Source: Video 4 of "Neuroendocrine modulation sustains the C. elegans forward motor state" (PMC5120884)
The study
The authors examine the anatomy, development and function of RID, a C. elegans neuron of previously unknown function whose process runs along the dorsal nerve cord. They use electron microscopy, genetics, transcript profiling, calcium imaging, optogenetics and tracking of freely moving animals.

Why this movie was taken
It is a representative recording of spontaneous movement for one genotype, a single L4-stage unc-39(hp701) mutant; a separate movie shows a wild-type (N2) animal. unc-39 encodes a Six/SO-family homeobox transcription factor; hp701 is a recessive missense allele (P298L) from a screen for mutations affecting RID development. The worm is on an NGM plate with a thin layer of OP50 bacteria. Single greyscale view, no fluorescent marker. The head is at the bottom at the start. In the locomotion assay, animals habituated for 5 min and were then recorded for 3 min at 10 frames per second on a motorized tracking stage, so position in the field alone may not show displacement. No clock or scale bar is visible in the frames supplied; the playback rate is not stated.

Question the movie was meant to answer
How does an unc-39(hp701) animal move spontaneously on a thinly seeded plate, in direction, run duration, pausing and speed?

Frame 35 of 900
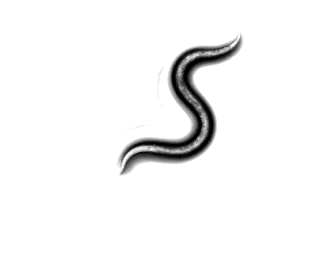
A crawling C. elegans is a muscle tube driven by opposing dorsal and ventral motor circuits. Excitatory motor neurons contract muscle on one side while GABAergic D-type neurons relax the other, and propagation of these bends along the body pushes the worm over the agar. Work in other animals shows that B-type motor neurons, with AVB and PVC input, drive head-to-tail waves for forward crawling, whereas A-type neurons, with AVA, AVD and AVE, drive tail-to-head waves for reversal. RID sends its process along the dorsal cord, where it could influence this balance. The unc-39(hp701) mutation disrupts a homeobox factor needed for RID development, so the recording asks how direction, run length, pausing and speed look in this mutant. UNC-39 may also act in other cells, so a defect here would not by itself implicate RID.

This L4 holds a smooth S-shaped posture, with four alternating bends from the head, at the lower end, to the tail. The mutant can therefore still form coordinated dorsal–ventral bends along its whole length, with no coiling or flaccid region. The bends are travelling from tail to head: after a short forward advance in the opening frames, the worm has been backing up since about frame 19, its nose drawn back along its own track and its tail pushed out. The recording thus catches the reversal programme early, probably under AVA/A-type drive.

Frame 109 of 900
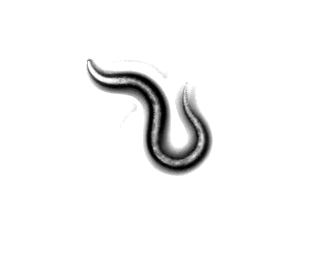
The worm finishes a short reversal, nearly stops, and then crawls forward into a deep turn. The backing movement dies out within the first few frames and the body holds almost still for about ten frames, while the head, at first bent away from the midbody bend, swings to the same side. From about frame 49 the worm moves forward. The shallow anterior bend has gone, and head and midbody join in one hooked curve. The head then straightens out and starts an opposite bend, which travels back along the body as the tip flexes the other way again. The tail is drawn after the body into the U-shaped bend, and heading changes by roughly a right angle.

Head-to-tail bend travel with the head leading identifies the forward gait. B-type motor neurons driven by AVB are the likely source of the wave. The reorientation probably comes from head motor neurons such as SMD, which facilitate head bending in other studies [PMC4854516] and are already active here while the body is still. This unc-39 mutant can therefore start and propagate forward bends, so any deficit may lie in how long or fast it sustains them.

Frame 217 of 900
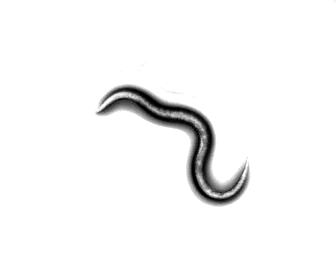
The worm's forward run breaks up into short forward and backward movements. It first crawls forward, with the tail following the track out of its deep bend. Then it backs up: the tail is pushed out beyond the posterior bend again, while the head retracts past fixed marks on the agar and the anterior bend shifts toward the nose. The head next swings to the opposite side and the body advances into this new hook. By the end the tail has slid back once more and the hook has become shallower, indicating a second brief reversal. The posterior body thus largely retraces one path, with little net progress.

Bends stay coordinated in both directions, so muscle and motor neurons seem able to execute either gait. Control has probably shifted repeatedly between AVB/B-type and AVA/A-type circuits. This strengthens the idea that the mutant struggles to sustain forward runs, perhaps through lost RID modulation, although wild-type worms also reverse and UNC-39 acts beyond RID.

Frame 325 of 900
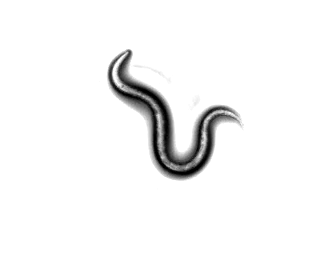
The mutant keeps switching between backward and forward movement, and by the end it has lost ground. The reversal under way first continues to about frame 247, carrying the worm back by roughly a third of a body length in all, with the tail pushed out around a new posterior bend and the head retracting. The posterior then barely moves while the head curls into a tight hook. A forward bout follows, covering about a sixth of a body length, in which the head extends out of the hook and the tail is drawn in. A fast reversal of about a quarter of a body length (about frames 289–311) cancels it along almost the same track. Finally the head swings to the opposite side and forward crawling restarts, slowly, while the posterior still keeps its U-bend.

The new heading suggests that head motor neurons are steering while body motor neurons hold the posterior posture. Forward AVB/B-type drive probably starts normally but soon yields to the reversal circuit, as expected if RID helps sustain it. Dwelling-like behaviour on food could look similar, so comparison with wild type remains essential.

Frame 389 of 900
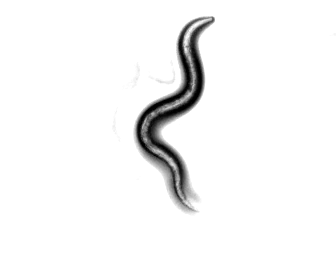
The mutant now makes its longest uninterrupted forward bout since the run broke up, with no visible reversal. It curls its head into a hook, swings it to the opposite side, then bends back to the first, and each bend passes tailward. The bend that began behind the head reaches the posterior midbody, staying almost level with the same agar mark while the body slides through it. The old U-bend moves out toward the tail, which follows the body's track. The agar therefore resists sideways slip, turning muscle bending into thrust.

Forward AVB/B-type drive has probably stayed dominant throughout, while head motor neurons supply the alternating bends and the body passes them on, partly through stretch sensing by B-type neurons, as shown in other studies. The forward circuit can clearly carry a wave over about half the body, which tempers my earlier suggestion that it soon yields to reversal. Any defect is probably intermittent, affecting how reliably runs last.

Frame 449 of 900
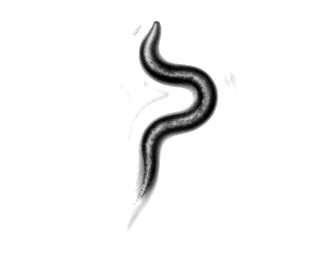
The mutant extends the forward run from the previous interval, with no visible reversal or long pause, so this run now outlasts every earlier forward bout. The body advances by about half its length. The bend that began behind the head travels to the posterior midbody, while the midbody bend ahead of it nears the tail and the old posterior bend runs off the tail tip. Meanwhile the head completes roughly one dorsal–ventral cycle, including one deep hook. The hook keeps its depth and holds its place beside the same agar mark while the body slides through it, and the tail leaves a groove behind.

Head motor neurons probably set the hook's size, and B-type neurons pass it back segment by segment, with D-type inhibition relaxing the opposite muscle. A full-body wave therefore does not fail in this mutant, extending the half-body evidence noted before. Any defect more likely concerns how long the forward state lasts. One good run does not show that RID works, because RID is not labelled and is probably modulatory rather than essential for the wave.

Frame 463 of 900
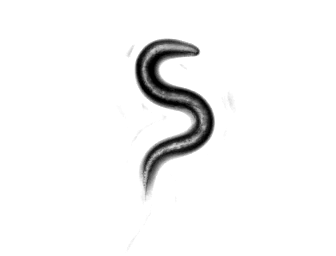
The mutant keeps its forward run going while the head steers into a new deep bend, with no reversal or clear pause. The nose starts almost in line with the neck and swings round through about a right angle as it moves ahead, flicking briefly the other way partway through. The bend behind the head becomes a hook and now lies farther from the nose. This bend and the opposite midbody bend stay nearly fixed against the agar marks while the body slides through them, and the tail advances along the track by about 13% of body length.

Head motor neurons such as SMD probably produce the large swing, with the brief flick a smaller head movement superimposed on it. Steady tail advance suggests that AVB/B-type drive continues undisturbed, so steering and propulsion operate together. This supports an intermittent run-duration defect over failed wave generation. Whether the hook reorients the path or is just another undulation is unresolved.

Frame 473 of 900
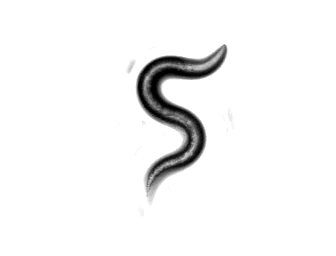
The mutant continues its forward run, and the head now reverses its bend, suggesting that the deep hook was one half of an undulation rather than the start of a tight turn. The nose first curls further into the hook, then swings quickly through the midline, and more gradually builds a bend on the opposite side while pushing ahead. The tail advances about 8% of body length without backing up, and the anterior body moves ahead by more.

Head motor neurons on opposite sides, probably including SMD and RMD, have exchanged dominance, while AVB/B-type drive likely persists. The hook keeps its place beside its agar mark as the body slides through, but the midbody bend shifts inward by less than half a body width. That bend is flattening as it nears the tail, so the body straightens a little and the front gains more ground than the tail. Rapid bend switching in the head is thus intact at this moment, consistent with earlier evidence that wave generation works. The interval is too short to test run duration.

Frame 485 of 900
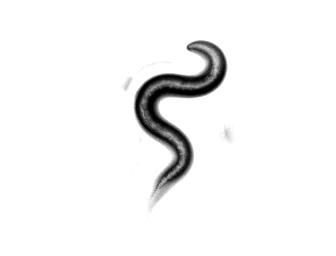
The mutant sustains its forward run and builds the opposite half of the head undulation into a deep hook of its own, strengthening the earlier reading that the previous hook was half a wave. The neck bend deepens steadily while the nose tip flicks: it curls in, briefly straightens, then curls further until it points back along the body. Head and neck muscles on one side have probably stayed contracted under SMD drive, with faster tip movements, perhaps from RMD, superimposed.

Propulsion continues underneath at nearly the same rate as before. The older hook now lies farther from the nose, the last bend runs off the tail, and the tail advances about 9% of body length without backing up. That hook stays essentially fixed against its agar mark, while the posterior bend shifts inward and flattens, so slip or relaxation is confined to the rear. AVB/B-type drive probably persists, and the large head bend does not halt forward progress.

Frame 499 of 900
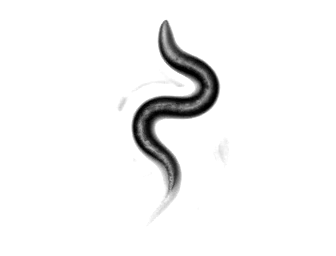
The mutant's head motor circuit switches sides again, completing this undulation and releasing the second deep hook without interrupting forward movement. The head stays curled at first while its tip makes small adjustments, then swings out quickly into a shallow opposite bend and settles with the nose pointing ahead. This favours alternating exploratory head bends over the start of a sharp body turn.

Opposing SMD and RMD neurons have probably exchanged activity. In other studies, GABAergic RME neurons inhibit SMD to limit head bending [PMC4854516]; they may help end the hook, and elastic recoil of cuticle and muscle could speed its release.

The vacated hook persists as a neck bend, nearly fixed against the agar, while the posterior bend shifts inward by roughly a quarter body width and flattens. The tail advances about 12–14% of body length, a slightly higher rate than in the previous interval, so whole-body travel as well as uncurling carries the nose ahead. AVB/B-type drive probably continues at full strength through the change of head side.

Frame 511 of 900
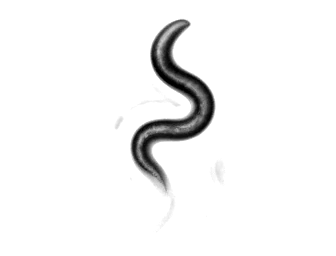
The mutant's forward run holds its pace, and most of the bending now becomes thrust. The whole body advances by about 11% of its length along the track, much the same rate as in the previous interval, with no reversal or pause. The neck hook and the opposite posterior bend stay essentially fixed against the agar marks while the body slides through them, and head end and tail gain equal ground, so there is less slip or flattening than before. The posterior bend comes to lie nearer the tail as the last bend runs off behind.

The head meanwhile deepens the shallow bend it started after leaving the second hook: the tip deflects, briefly straightens, then curls progressively further. SMD probably holds the slower bend while RMD adds the flick.

AVB/B-type drive thus probably persists through another head half-cycle. Steady advance through both a hook release and a new head bend suggests that the body wave, once established, runs on largely independently of what the head is doing.

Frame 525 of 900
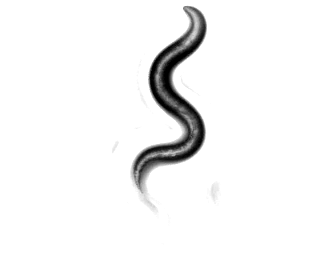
The mutant's forward run continues at a steady rate as its head begins another half-undulation. The tail advances about 12–13% of body length, hardly different from the previous rate once the slightly longer interval is allowed for, and it does so without backing up or pausing.

The head first curls a little further, swings out quickly until the nose points ahead, then gradually builds the opposite bend. This probably reflects a handover between opposing SMD and RMD neurons, this time with no deep hook. The neck bend stays almost level with its agar marks as the body slides through, now lying farther from the nose. The midbody and posterior bends shift inward by about a quarter body width. This flattening lets the front of the body gain more ground than the tail, and shows modest slip or relaxation.

Sustained AVB/B-type drive probably explains the steady progress, whether the head is deeply or shallowly bent. The forward circuit is thus capable of efficient crawling over several undulations; whether RID loss makes such runs shorter or slower needs the wild-type comparison.

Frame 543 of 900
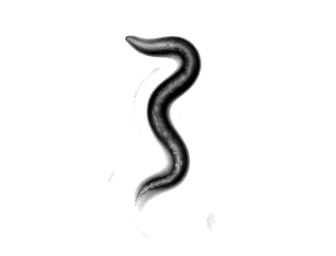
The mutant keeps its forward run but slows while the head makes another deep bend. The tail advances about 10% of body length without backing up, less than in the previous interval although this one is longer, so its rate falls to about 60%. The nose first curls steadily until it points back along the body, then swings out quickly and starts a slight opposite bend, leaving the head roughly at right angles to the body.

SMD neurons on one side probably held this curl until opposing SMD and RMD neurons took over. The vacated head bend stays close to its place against the agar and the neck bend drifts only slightly, but the posterior bend shifts inward by about half a body width and flattens, so its grip includes slip or relaxation.

The deep head bend alone is a poor explanation for the slowing, since the second deep hook was made and released earlier in this run with less loss of pace. Weaker AVB/B-type drive is a possible cause. Speed fell without a reversal, so slowing and run termination should be scored separately against wild type.

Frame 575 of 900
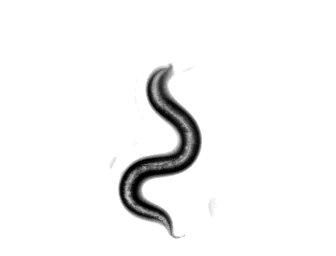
The mutant ends its long forward run with a sustained reversal, its clearest backing movement since that run began. Forward movement dies away over the first few frames, and from about frame 549 the nose retracts around the old anterior bend and into the neck's former track, with small tip deflections. Meanwhile the tail pushes out into a new posterior hook and then begins the opposite bend at its tip. Retraction is fastest almost at once, then continues more slowly to the end, covering about a third of a body length or slightly more.

Existing bends stay close to their agar marks but pass headward along the body: the former posterior bend now lies near midbody, deepened by roughly half a body width. This tail-to-head wave probably reflects AVA/A-type drive replacing AVB/B-type drive, so the reversal motor programme works strongly here, and its abrupt onset looks like a switch rather than a gradual fading of the forward gait.

The slowing just before may have been an early sign of this switch. Lost RID support could make such switches likelier, but a spontaneous wild-type reversal could look the same.

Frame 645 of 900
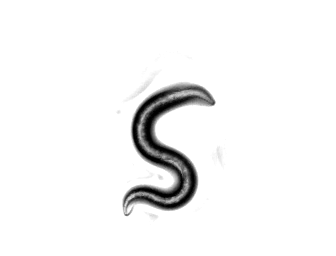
The mutant's reversal ends in a near-pause and a weak forward bout, and then the body backs up again. The last backing dies out by about frame 583. The head swings to the opposite side and curls deeply until the nose points back along the body while the rest of the worm is almost still. It then partly uncurls and the front and middle of the body creep ahead, by about a tenth of a body length by frame 615, with the tail barely following and the posterior bend flattening inward. Head motor neurons, probably SMD and RMD, are thus active while neither body gait makes much headway.

The nose then retracts in a fast reversal of more than a third of a body length. The tail pushes out around a new posterior bend and starts the opposite one, while the head bend runs off the nose, leaving a broad C-shaped anterior bend. AVA/A-type drive has probably prevailed again.

This sequence adds brief pausing and slow forward movement to the mutant's repertoire. It could reflect unreliable forward-state maintenance, as RID loss might cause. Two reversals close together with a change of head side could equally be one extended reorientation, or dwelling on food.

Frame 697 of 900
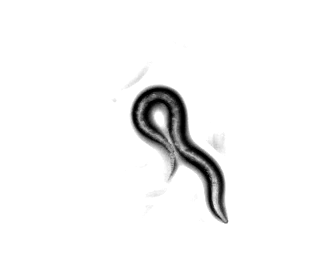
The mutant turns its reversal into an omega turn, a reorientation manoeuvre, and then crawls forward on a new heading. The anterior body first deepens its C-shaped bend while the tail stays almost still. Head and neck then curl round until they meet the posterior body. There the head swings the other way and slides out alongside it, with further alternating bends. The loop tightens while staying close to the agar marks, and the tail is drawn in, slowly then faster, by roughly a third of a body length, cutting inside its old bend.

AVA/A-type drive has probably given way to AVB/B-type drive. In other studies SMDV, RMDV and RIV are active during turns, more so in ventral ones [PMC13246447]; the bend's side is unresolved here.

This reversal-to-turn sequence thus remains available despite the *unc-39* mutation. It shows that the last reversal led into an effective reorientation, so reversals alone cannot be counted as forward-state failures. Whether the new run lasts is the relevant test.

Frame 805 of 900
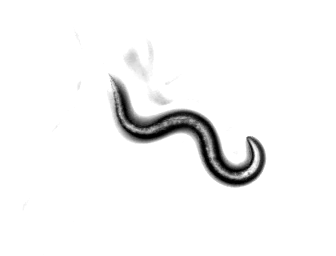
The mutant passes the test left by its last turn: the new forward run holds throughout this interval, with no visible reversal or clear pause. The posterior body slides round the omega loop, which stays almost fixed against the agar marks until the tail leaves it and its groove. The tail advances fairly steadily, by more than half a body length.

Meanwhile the head bends one way, swings into a hook on the other side, swings back, then curls deeply again. The first hook travels tailward to the posterior body but shifts inward by about a body width, showing slip or flattening; the following bend holds its place better.

Sustained AVB/B-type drive and alternating SMD and RMD activity probably explain this. The omega turn thus led into a sustained forward run, which supports a variable rather than absolute run-duration defect in this *unc-39* mutant, if there is one. The final deep hook is not evidence that the run is ending, since similar hooks occurred mid-run and the tail is still advancing.

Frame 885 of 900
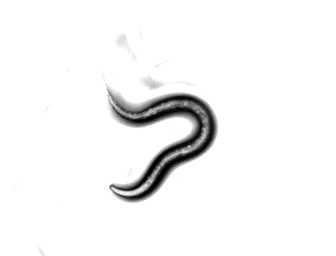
The mutant's post-turn run ends in a brief reversal, which leads into a sharp turn and renewed forward crawling. The head first uncurls from its hook and pushes ahead as the tail advances a little. From about frame 817 the nose retracts about a quarter of a body length, back to where the neck had bent, while the tail pushes out and starts a new opposite bend; the reversal lasts only about 20 frames. With the tail almost still, the head curls deeply to the other side, so forward movement redirects through a broad U without touching the body. The tail then advances steadily and passes the place where the reversal began, as the head alternates sides.

AVB/B-type drive probably gave way to AVA/A-type drive, then recovered while SMD, perhaps with RIV, biased the turn. The interruption came about 150 frames after the omega turn began. It would fit fragile forward maintenance, possibly from RID loss, but ordinary reversal-and-turn reorientation would look similar.

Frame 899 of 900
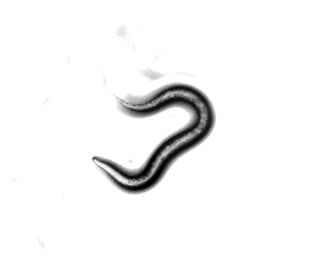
The mutant carries its renewed forward run to the end of the recording, with no reversal or clear pause. The tail advances about 8% of body length and leaves its groove behind. The bends stay almost fixed against the agar marks while the body slides through them, so slip is low and most of the bending becomes thrust. Meanwhile the head curls further, then swings out quickly. Its tip starts a slight opposite bend, then straightens as the nose pushes ahead.

AVB/B-type drive has probably persisted while opposing SMD and RMD neurons exchanged activity. The tail's rate is about two-thirds of that in the middle of the long run, similar to the slower stretch just before that run ended, so the gait has recovered its coordination after the last reversal and turn but not its best speed. The movie cuts this run off, so its full duration is unknown. This *unc-39* animal can crawl, reverse and turn in a coordinated way; its interrupted runs are consistent with weakened forward maintenance, but attributing that to RID needs many wild-type animals and RID-specific tests.

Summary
Forward crawling needs head-to-tail bends and reversal needs tail-to-head bends. In other studies these are driven by AVB/B-type and AVA/A-type circuits, while SMD and RMD steer the head. No neuron is labelled here, so these assignments are inferred. The mutant was reversing at about frames 19–39, nearly stopped, then crawled forward through a deep turn (about 49–147). It next shuttled between forward and backward bouts, ending behind where the first of these reversals began (149–311). Its longest forward run followed (about 313–547), with alternating head bends. Speed rose gradually to about twice its starting value by frame 500 and fell before the end. An abrupt reversal ended the run (about 549–583). A near-pause with head swings, a weak forward bout and a second reversal followed (to about 643), then an omega turn and renewed forward crawling, which held to about 815. A brief reversal (about 817–837) and sharp turn came next, and the worm was crawling forward again at the end (899). Wave generation was intact in both directions; the choice of direction was what varied.

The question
The movie answers this partly. This *unc-39(hp701)* animal moves in coordinated bends and goes forward for about two-thirds of the recording, but seven reversals interrupt it. Before and between reversals, forward runs last from about 20 to 235 frames, and the final run is cut off. Clear pausing is rare: the body is nearly still for about ten frames at some switches of direction, as around 39–47 and 583–593. Within the long run speed varies about twofold, with the body advancing roughly 0.6% to 1.3% of its length per frame. Absolute speed and duration cannot be given, because playback rate and scale are unknown. In the companion wild-type movie the bends travel tailward throughout 600 frames with no reversal, and move about twice as far along the body per frame. If both movies play at the same rate, this mutant is slower and more often interrupted. One animal of each genotype cannot establish the defect or attribute it to RID.

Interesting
1. Head and body activity separate: the head swings or curls while the body stays almost still (39–47, 583–593). Head motor neurons may remain active when neither body circuit dominates. I am confident of the movement, less so of the cause. Imaging SMD with AVA and AVB in freely moving animals would test it.

2. The long run builds up slowly (313 to about 500) and slows before it ends, whereas reversals reach full speed almost at once. Forward drive may accumulate while reversal is triggered. Head-bend depth did not predict speed within this run. Confidence is low from one run; align speed to run onset and end in many mutant and wild-type animals, and ask whether slow build-up depends on RID.

3. Short direction switches cluster before one long run, suggesting slow behavioural states rather than a constant chance of reversal. Confidence is low from one animal. Compare run-length distributions with a single-rate model, then test whether RID-specific *unc-39* rescue or RID stimulation shifts the states.

